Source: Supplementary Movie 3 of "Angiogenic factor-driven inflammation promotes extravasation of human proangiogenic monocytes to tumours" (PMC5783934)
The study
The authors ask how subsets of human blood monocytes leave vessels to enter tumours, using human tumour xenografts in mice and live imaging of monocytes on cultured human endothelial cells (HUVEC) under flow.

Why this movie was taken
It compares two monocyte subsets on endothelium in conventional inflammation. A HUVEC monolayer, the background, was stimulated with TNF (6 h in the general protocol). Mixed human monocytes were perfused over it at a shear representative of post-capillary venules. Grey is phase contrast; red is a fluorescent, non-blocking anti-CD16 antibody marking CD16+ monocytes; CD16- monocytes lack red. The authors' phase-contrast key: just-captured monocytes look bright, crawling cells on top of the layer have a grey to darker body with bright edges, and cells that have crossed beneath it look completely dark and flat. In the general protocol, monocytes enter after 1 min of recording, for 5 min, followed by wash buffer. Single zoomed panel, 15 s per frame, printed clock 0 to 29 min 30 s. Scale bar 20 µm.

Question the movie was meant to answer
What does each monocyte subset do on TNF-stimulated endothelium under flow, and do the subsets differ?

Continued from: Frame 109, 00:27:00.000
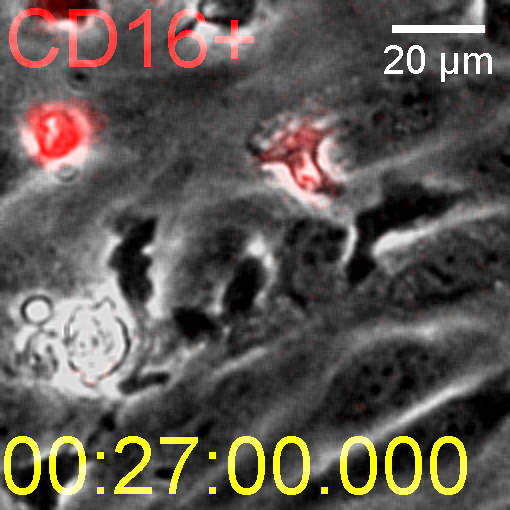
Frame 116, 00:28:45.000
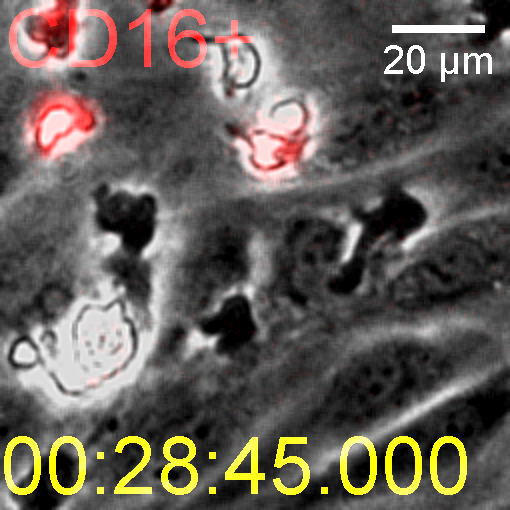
The subset difference persists, with CD16+ monocytes still on the endothelium and crossed CD16- cells moving beneath it. The non-leader CD16+ cell withdraws its front from the crossing zone by 27:30, forms a bar with a narrow labelled rear, then contracts into a bright body, as expected of surface repolarisation. By 28:45 a smooth, bright, 8 µm round profile replaces that rear. Its sparse anti-CD16 favours a newly touching CD16- monocyte, though a bleb is possible. The leader re-brightens from about 27:45, so the spreading I suggested was not sustained.

An unlabelled surface crawler, dark until about 28:00, regains bright edges after moving roughly 12 µm, again showing that darkness alone does not prove crossing.

Below, the lobed cell beside the large one shifts its bulk about 9 µm away, behind a tapering tail, as the strip on the other side disappears, supporting a single cell drawing its rear through. Two neighbouring crossers, which had arrested as separate monocytes, come together into one dark outline by 28:45; they probably abut or overlap, since the outline no longer separates them. The blebbing monocyte swells smoothly but stays bright and uncrossed.

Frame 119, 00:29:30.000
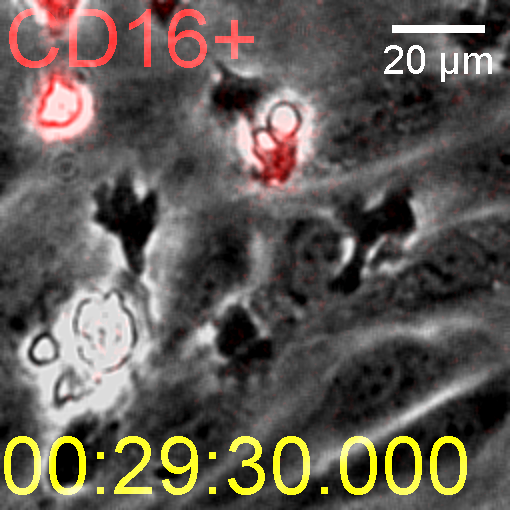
The recording ends with CD16- monocytes migrating beneath the endothelium and both trackable CD16+ monocytes without a demonstrated crossing after about 25 min, which fits luminal crawling. The leader rounds further and moves about 4 µm. The other condenses into a dark, strongly labelled body with bright, rounded lobes. A second lobe has now formed, so blebs become more plausible than the touching CD16- cell I favoured. Its darkening could be flattening or late insertion, and the movie stops before this resolves.

Below, the lobed CD16- cell extends finger-like fronts away from the large cell while its rear narrows to a tail, fitting front protrusion with rear contraction. Nearby crossers grow new lobes.

The unlabelled crawler darkens again within 30 s while moving about 6 µm, and the blebbing monocyte's bright body shrinks beside a growing dark patch, possibly insertion. CD16- behaviour is therefore mixed, and the few CD16+ cells here show a tendency, not a rate.

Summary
TNF-inflamed endothelium captures monocytes from flow and gives them a surface to crawl on and sites to cross, probably through selectins, VCAM-1, chemokines and integrins, none labelled here. No lasting gap opened visibly in the HUVEC layer. CD16- monocytes arrested from about 1:15–1:45, spread from 2:15, and probed with feet that often retracted. From about 5:00 some feet persisted, fitting insertion beneath the endothelium. Three transfers near the same border finished almost together, at about 10:15–10:45, having taken roughly three and a half to over five minutes where the foot could be timed; a fourth followed by 15:30. Crossed cells then stayed dark and kept remodelling; by 29:30 one lobed cell had fingered fronts and a tapering rear.

CD16+ monocytes arrived about 4:00 and separated into two cells, linked by a strand until about 15:00. The leader travelled roughly 70 µm, mostly before 19:00, then slowed and rounded. Its body was mostly dark from 7:00 to 18:30, but it turned bright and tall by 19:00, which argues that it had been spread thin on the surface. Its partner repeatedly extended, contracted and repolarised. Suspected insertions of CD16+ cells did not persist, though the partner's final darkening is unresolved.

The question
The movie answers partly. Both subsets are captured on TNF-stimulated endothelium, but they then tend to differ: about four CD16- monocytes crossed, while neither of two trackable CD16+ monocytes demonstrably crossed in about 25 min. The frames at 10:30 and 15:30 show dark, flat CD16- cells. For CD16+ cells the telling frames are 18:30 to 19:00, when the leader regains a bright centre; at 12:00 it was as dark as the crossed cells, so phase contrast at one moment does not settle its level. In the authors' companion movie with angiogenic factors, labelled CD16+ cells become flat and dark with little bright edge and stay so for many minutes, so a lasting CD16+ crossing would probably have been recognised here. The difference is not absolute, since some CD16- cells remained above. One field with two followed CD16+ cells cannot give rates, and the CD16+ cell at 29:30 is ambiguous. Without an unstimulated comparison, TNF's own contribution is untested.

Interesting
First, three CD16- monocytes crossed near one endothelial border at nearly the same time, suggesting a permissive junction. In neutrophils, uneven endothelial ICAM-1 sets such hotspots (PMC9827561). Confidence is low to moderate, as the cells also arrested close together. Map crossings against labelled VE-cadherin and ICAM-1 and compare with randomised positions.

Second, darkening reversed in two unlabelled monocytes, the surface crawler (15:15–29:30) and the blebbing cell beside the large rounded one, and in the CD16+ leader. This could be abandoned insertion or mere flattening. I am fairly confident of the reversal, not its cause. Confocal imaging with labelled endothelial membrane would place each cell above or below.

Third, unlabelled monocytes gathered around the large rounded cell, and one probably squeezed past it beneath the layer (25:30–27:00). It may be a dividing or dying endothelial cell that attracts monocytes or disturbs flow, but several of these monocytes came from a clump captured beside it by 1:15, so proximity may be enough. Its identity is uncertain and attraction is a guess. Use endothelial, DNA and apoptosis markers, then compare monocyte arrest near rounded and flat cells.

